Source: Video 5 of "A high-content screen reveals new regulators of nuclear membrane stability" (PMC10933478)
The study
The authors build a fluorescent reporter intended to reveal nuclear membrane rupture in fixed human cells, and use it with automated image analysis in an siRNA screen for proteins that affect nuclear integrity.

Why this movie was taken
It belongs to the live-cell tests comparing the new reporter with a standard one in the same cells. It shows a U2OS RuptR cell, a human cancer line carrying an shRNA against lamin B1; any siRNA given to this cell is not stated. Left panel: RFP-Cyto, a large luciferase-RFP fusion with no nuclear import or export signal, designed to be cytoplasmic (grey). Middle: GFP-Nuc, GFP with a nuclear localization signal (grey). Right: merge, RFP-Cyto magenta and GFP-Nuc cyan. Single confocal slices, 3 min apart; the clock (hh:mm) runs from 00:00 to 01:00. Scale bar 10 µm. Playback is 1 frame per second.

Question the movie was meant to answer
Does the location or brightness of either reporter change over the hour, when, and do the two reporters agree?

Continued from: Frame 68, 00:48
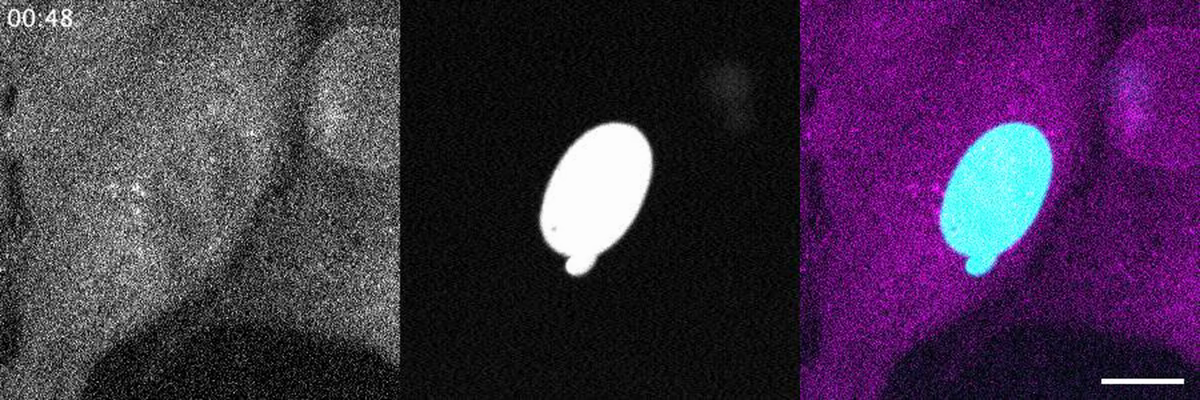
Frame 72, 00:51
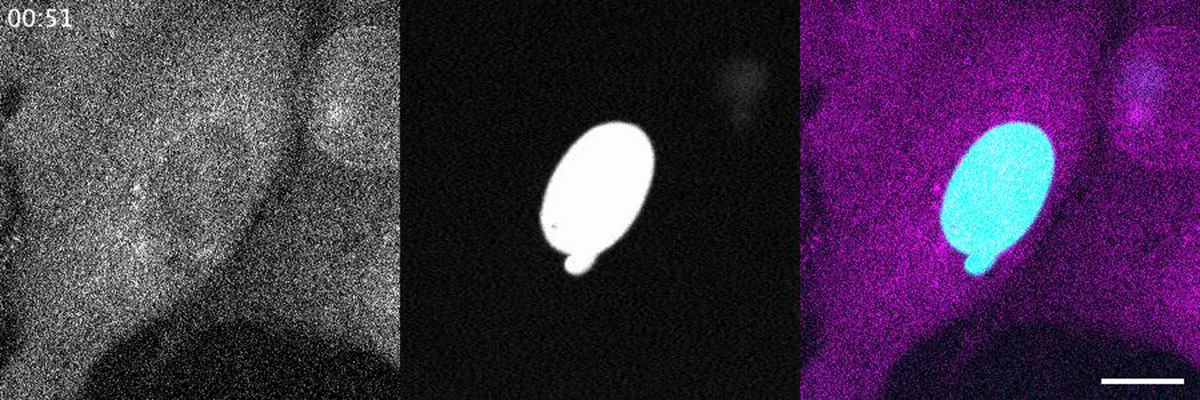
The repaired nucleus keeps both proteins inside at 00:51, about 21 minutes after the tear was first seen. GFP-Nuc remains concentrated in the nucleus and bleb with no new cytoplasmic haze, so import still works behind a closed barrier. RFP-Cyto also persists in the nucleus at 80-90% of the level in the surrounding cytoplasm, much as at 00:48, although the outline is easier to make out. Darker patches inside keep the positions they have held since soon after the rupture, so they probably reflect nucleoli or dense chromatin excluding a trapped protein. The overall nuclear level is a few percent below that at 00:30-00:36, so very slow loss cannot be excluded.

The bleb and its neck are unchanged, and the GFP-Nuc-poor spot shows no enlargement like that at 00:30, in keeping with a barrier that is holding.

Fewer RFP-Cyto puncta are distinct beside the nucleus, probably because some moved out of the slice. The neighbour's faint GFP-Nuc patch has moved back toward the middle of its rounded body and is brighter than during most of the hour so far. This could be a shift in depth, and it remains far dimmer than an intact nucleus, so its state stays unresolved.

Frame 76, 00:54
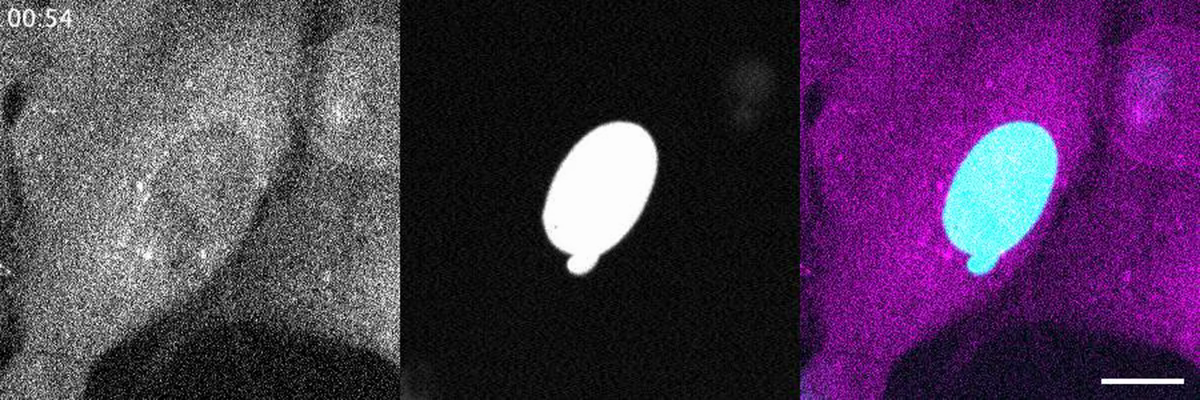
The repaired nucleus still holds both proteins at 00:54, about 24 minutes after the tear was first seen. GFP-Nuc stays concentrated in the nucleus and bleb with no new cytoplasmic haze, so import continues behind a closed barrier, and the necked bleb is unchanged as it shifts slightly with the nucleus.

RFP-Cyto remains inside at 80-85% of its level in the surrounding cytoplasm. The cytoplasm looks brighter than at 00:51, but the nucleus and neighbouring cells brighten with it, so the frame as a whole has changed and the share of RFP-Cyto held in the nucleus has not. Several RFP-Cyto puncta are distinct again along the nuclear edge, probably through local movement or a slight change in depth. Slow loss of nuclear RFP-Cyto remains possible, because its level is a few percent below that just after the tear.

The GFP-Nuc-poor spot is smaller again, with no change in the barrier. The neighbour's GFP-Nuc patch remains faint compared with the intact nucleus, so its state remains unresolved.

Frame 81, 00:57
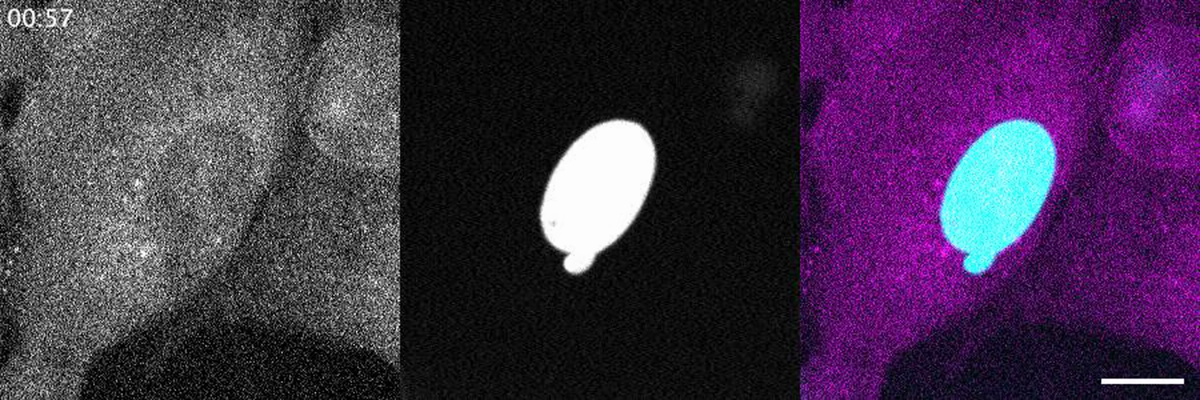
The repaired nucleus still holds its barrier at 00:57, about 27 minutes after the tear was first seen. GFP-Nuc stays concentrated in the nucleus and bleb with no new cytoplasmic haze, and the necked bleb is unchanged, so nothing suggests a second rupture.

RFP-Cyto remains inside, at about 80-85% of the level in the surrounding cytoplasm, compared with nearly 90% just after the tear and about half before it. The nucleus has therefore been slightly darker than its surroundings ever since the rupture, and that contrast has deepened only a little over 27 minutes, across frames that sample different puncta and different brightness. Chromatin and nucleoli taking up space could account for the constant part of the difference. The small downward drift could be slow loss of trapped RFP-Cyto, perhaps by degradation or a very small leak, but a change in the cytoplasm used for comparison would also produce it.

The GFP-Nuc-poor spot is slightly larger again without leakage, within its usual range. The neighbour's GFP-Nuc remains faint, so its state is unresolved.

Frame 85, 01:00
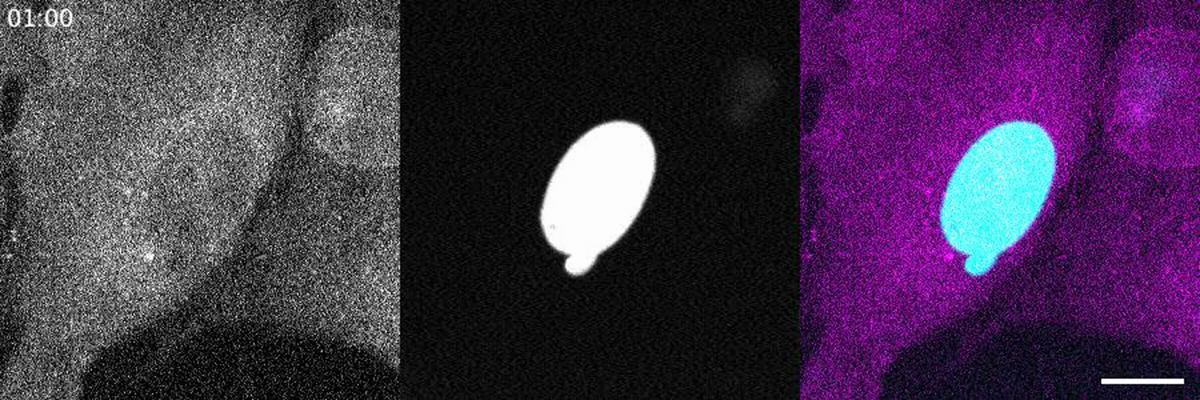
The repaired nucleus ends the hour with its barrier holding, about 30 minutes after the tear was first seen. GFP-Nuc stays concentrated in the nucleus and bleb with no new cytoplasmic haze, and the necked bleb is unchanged, so the probable weak point remains without a visible second rupture.

RFP-Cyto is still inside, at about 80-85% of the level in the surrounding cytoplasm, far above the half-level seen before the rupture. It has drifted down by only a few percent since 00:30. Chromatin and nucleoli excluding trapped protein explain why the nucleus never quite matches the cytoplasm, and very slow loss may explain the drift.

Over the hour, both reporters change in the same interval, between 00:27 and 00:30, then diverge: the GFP-Nuc haze more than halves every three minutes at first and is nearly gone by about 00:40, while RFP-Cyto keeps a lasting, perhaps very slowly weakening, record. That persistence is what a fixed-cell reporter needs, although this is one cell.

RFP-Cyto puncta again shift locally outside the nucleus. The neighbour never regains an intact nucleus's level of GFP-Nuc, leaving its state unresolved.

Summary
The nuclear envelope keeps two protein pools apart: importins concentrate GFP-Nuc in the nucleus, while RFP-Cyto is too large for the pores and lacks an import signal. From 00:00 to 00:27 this barrier held in the central U2OS cell, with nuclear RFP-Cyto steady at about half its cytoplasmic level, although the nucleus already carried a necked, GFP-Nuc-filled bleb, a likely weak point when lamin B1 is reduced. Between 00:27 and 00:30 the envelope ruptured. RFP-Cyto rose to nearly 90% of its cytoplasmic level in the nucleus and entered the bleb too, and some GFP-Nuc escaped as a faint cytoplasmic haze. About 40% of that haze was left at 00:33, a sixth at 00:36 and a few percent by 00:42, so the hole had probably closed or become very small within minutes while import continued; repair proteins are not labelled. RFP-Cyto stayed inside, probably trapped because it has no export signal, and fell by only a few percent to 01:00. The bleb persisted, and no second rupture was visible.

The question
Both reporters change location, and they agree on when: 00:27 is the last frame with normal compartments, and 00:30 shows RFP-Cyto entry with GFP-Nuc escape. They disagree on duration. GFP-Nuc looks almost normal by 00:36, whereas RFP-Cyto still marks the nucleus at 01:00, at about 80-85% of the cytoplasmic level. The movie answers clearly for one small rupture in one cell, with timing limited to 3 minutes. It answers only partly on brightness: nuclear GFP-Nuc is saturated, so its loss cannot be measured, and RFP-Cyto varies across the whole frame from one time point to the next, so only its ratio between nucleus and cytoplasm is informative. It cannot give detection rates, or say how long RFP-Cyto persists beyond 30 minutes.

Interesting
1. The bleb precedes the rupture, keeps its size through it and lasts to 01:00. GFP-Nuc dips there at 00:30, but also along the rest of the nuclear margin, so the movie does not locate the hole. In mouse fibroblasts, blebs outlive repair and can rupture repeatedly [PMC13761373], so this one could tear again. Confidence in its persistence is high, in its being the site low. Labelled BAF or CHMP4B, with faster imaging, would locate the hole; longer imaging would test repeated rupture.

2. Nuclear RFP-Cyto never quite equals the cytoplasm after the rupture, and drifts slightly lower over 30 minutes. RFP-Cyto-poor patches hold their positions in the nucleus, which fits nucleoli or dense chromatin excluding trapped protein; the drift could be slow leakage, degradation or a change in the cytoplasm used for comparison. In the study's longer movie of another rupturing cell, the nuclear share of RFP-Cyto also falls slowly after GFP-Nuc has returned. Confidence in slow loss is low to moderate. Z-stacks with a DNA marker, and photobleaching nuclear RFP-Cyto to look for exchange, would separate these.

3. A neighbour has a rounded RFP-Cyto outline with a focus inside, and a faint two-lobed GFP-Nuc patch that shifts and brightens somewhat around 00:48-00:54 but never approaches the level of an intact nucleus. Mitosis is unlikely, because in the study's dividing cell GFP-Nuc spreads throughout the cell and RFP-Cyto is excluded from chromosomes. An unrepaired rupture, a damaged cell or low expression remain possible. Confidence in any one is low. A live DNA dye and imaging over several hours would distinguish them.

